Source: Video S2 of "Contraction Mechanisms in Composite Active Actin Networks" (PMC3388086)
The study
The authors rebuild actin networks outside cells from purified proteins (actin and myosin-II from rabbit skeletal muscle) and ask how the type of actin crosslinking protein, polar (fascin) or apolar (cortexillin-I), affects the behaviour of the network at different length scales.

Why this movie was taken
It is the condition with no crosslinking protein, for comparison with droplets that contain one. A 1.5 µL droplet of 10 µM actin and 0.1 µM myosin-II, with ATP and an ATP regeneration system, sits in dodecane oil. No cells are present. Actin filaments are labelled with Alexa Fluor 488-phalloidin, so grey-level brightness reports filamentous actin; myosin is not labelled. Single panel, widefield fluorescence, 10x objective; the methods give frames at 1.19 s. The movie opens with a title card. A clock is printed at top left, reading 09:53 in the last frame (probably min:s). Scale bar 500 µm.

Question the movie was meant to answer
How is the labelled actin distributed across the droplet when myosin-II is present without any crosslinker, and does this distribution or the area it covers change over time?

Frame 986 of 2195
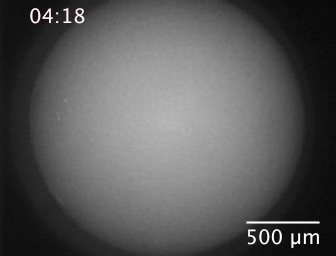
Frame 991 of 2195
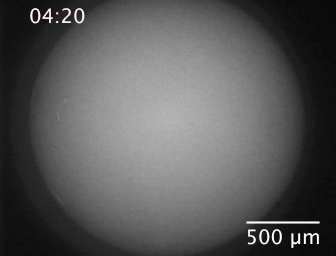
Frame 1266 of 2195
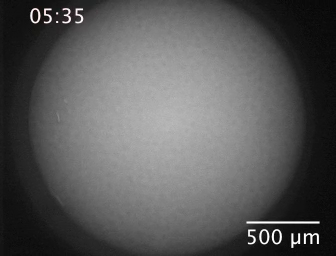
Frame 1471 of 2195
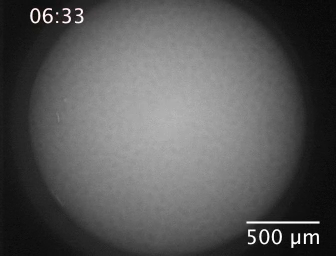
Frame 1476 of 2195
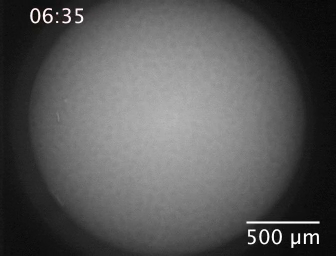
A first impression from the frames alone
Uncrosslinked actin-myosin develops a standing, slowly coarsening density pattern without contracting. Frames: the phalloidin signal is smooth until about 03:30. Faint darker patches then appear, persist in place and deepen, becoming obvious across the field by 07:15-09:53 while actin still reaches the oil boundary. The notes put them at about 30 µm wide, 80-90 µm apart and about 3% deep by the end. One patch in the lower-left part of the close-up can be followed at the same place from about 06:07 to 09:53. Established: motors with too little connectivity are expected to cause local fluctuations without global contraction. Inference: what is unexplained is a quasi-regular spacing that grows over minutes while patches stay put. This resembles arrested phase separation or a microscopic contraction that stalls, more than random motor fluctuations. The background treats this droplet as the plain no-crosslinker comparison and does not mention a pattern.

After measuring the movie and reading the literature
"Homogeneous" actin–myosin drop slowly forms coarsening mottled pattern
In the one drop filmed, purified actin and muscle myosin with no crosslinker, described in the paper as staying homogeneous, slowly developed a faint standing pattern of brighter and darker patches about 60, later 75-90, micrometres apart, while the actin did not pull inward; the cause is untested.

The decisive test cannot be run: no movie lacks myosin, and this is the only crosslinker-free droplet (1 of 1). What follows is a firm observation with an untested cause.

Actin with muscle myosin and no crosslinker is the paper's non-contracting reference, said to 'remain homogeneous'. Its actin does keep filling the drop, but it does not stay homogeneous. After flattening, the drop is smooth in the first 45 s and mottled everywhere by the end. Contrast shared by independent frame halves rises from undetectable at 47 s to 0.4% near 200 s and 1.3% at 571 s; mean wavelength grows from 55 to 76 µm after 222 s. Fine structure peaks and fades while broad structure grows, and bright maxima become fewer. Counted dark patches, however, do not become fewer or farther apart, so coarsening is a spectral result, not a count of merging holes. The pattern stands: late windows correlate at 0.97, and local matching finds no inward strain though it detects a synthetic 2% shrinkage. A fainter, unrelated mottle precedes it at about 95-200 s.

Focus, bleaching and saturation do not explain it: debris stays sharp, brightness is flat while contrast grows, nothing saturates. One codec-frequency line is raised, too narrow to make the pattern.

None of five other movies repeats the condition. Two of five, both with fascin, show whole-field mottles. The 10 µM fascin droplet does so in 18-45 s, before most of its inward pulling. This fits a weak form of the same local rearrangement. Against it, fascin bundles actin without motors, its mottle has opposite skew, and the cortexillin droplet contracts without a comparable mottle.

I favour local actomyosin rearrangement below the connectivity threshold, at about 45%. Passive restructuring, a surface layer and rigor crosslinking remain open; contrast that is constant across the drop's inner radius fits a surface film or a focal slab. The first reader's 'arrested' or 'stalled' is not supported, because scale and contrast still rise at the end; its rejection of random fluctuations is supported for the late pattern.

Figure 1C-D shows this droplet as smooth, and Figures 1E and S1 plot only area; Figures 4 and S5 were not opened. The nearest opened paper, PMC10693642, reports depleting asters without crosslinker at low ATP and six-fold more myosin. What remains new is a standing, spectrally coarsening mottle under ATP regeneration in one droplet. Replicates without myosin, with blebbistatin, and with confocal depth scans would decide.

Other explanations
1. Passive gel restructuring (bundling, depletion, phase separation or syneresis without motor work), about 20%. For: slow, smooth, dark-skewed. Against: 10 µM actin alone is normally an unbundled entangled solution (established knowledge). Not testable here: no myosin-free movie.
2. Layer at or near glass or oil surface (settling, adsorption, film), about 15%. For: absolute contrast is flat (SD 1.69-1.81 grey levels) out to 90 px from the centre while background falls from 167 to 128; immobile. Against: an in-focus slab of bulk gel gives the same; casein was added against surface interaction. The rise beyond 105 px is confounded by the droplet edge.
3. ATP shortfall and rigor crosslinking, about 10%. For: foci without crosslinker are described at low ATP. Against: ATP regeneration system. ATP was not measured in this movie.
4. Trace crosslinker or damaged myosin, about 5%; a variant of the leading account.
5. Optical, focus, bleaching or codec artefact, about 5%. Against: the debris rod stays sharp (relative peak 0.14-0.19), brightness is flat from about 150 s while contrast grows, nothing is saturated. For: one late window has excess power at the 8-px vertical codec frequency (3.3 against ring median 0.72; horizontal 0.41), too narrow to make an isotropic moving peak; droplet edge gradient softened from 0.057 to 0.033 relative, mostly before 600 frames, likely spreading; compression could hide weaker early signal.
6. Random motor fluctuations: contradicted for the late pattern by its persistence; possible for the early transient.

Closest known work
Nearest: PMC10693642 (opened). Actin at 12 µM with 600 nM myosin II and no crosslinker forms actomyosin asters that deplete their surroundings, at low ATP. Same: uncrosslinked local clustering, rabbit muscle actin among the samples. Different: six-fold more myosin, low ATP, confocal, compact foci. What is left as new is a faint, standing, space-filling mottle with rising spectral scale, at 0.1 µM myosin under ATP regeneration, in one droplet.
PMC9119625 (opened): theory, local fluctuations without global contraction at low connectivity; no pattern in passages read.
PMC3162599 (keyword look only): actin/fascin/myosin dynamics, nothing crosslinker-free in the passage returned.
PMC5007339, PMC6251913: search entries only, not opened. Smith 2007 (Biophys J, cited by PMC10693642) and Soares e Silva 2011 (recalled from memory) were not found and may be closer.

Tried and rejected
Drift and contraction: no inward strain, synthetic 2% shrink recovered; a first attempt failed on a library argument. Focus, bleaching, saturation: not supported. Deepening without coarsening: contradicted by falling 44-51 µm power and fewer bright maxima, but the dark-patch count and constant dark spacing do not show coarsening. Surface versus bulk: radial contrast does not decide. Codec grid: mixed, one axis raised. Composite droplet S6: the two-frame cross-spectrum failed at two time points (0.000) and gave 0.18-0.97% elsewhere, mostly specks, so it is weak evidence. Power-law growth: dropped, since zero time is uncertain and the wavelength dips at 150-220 s. Myosin-free control: none in the movie list.

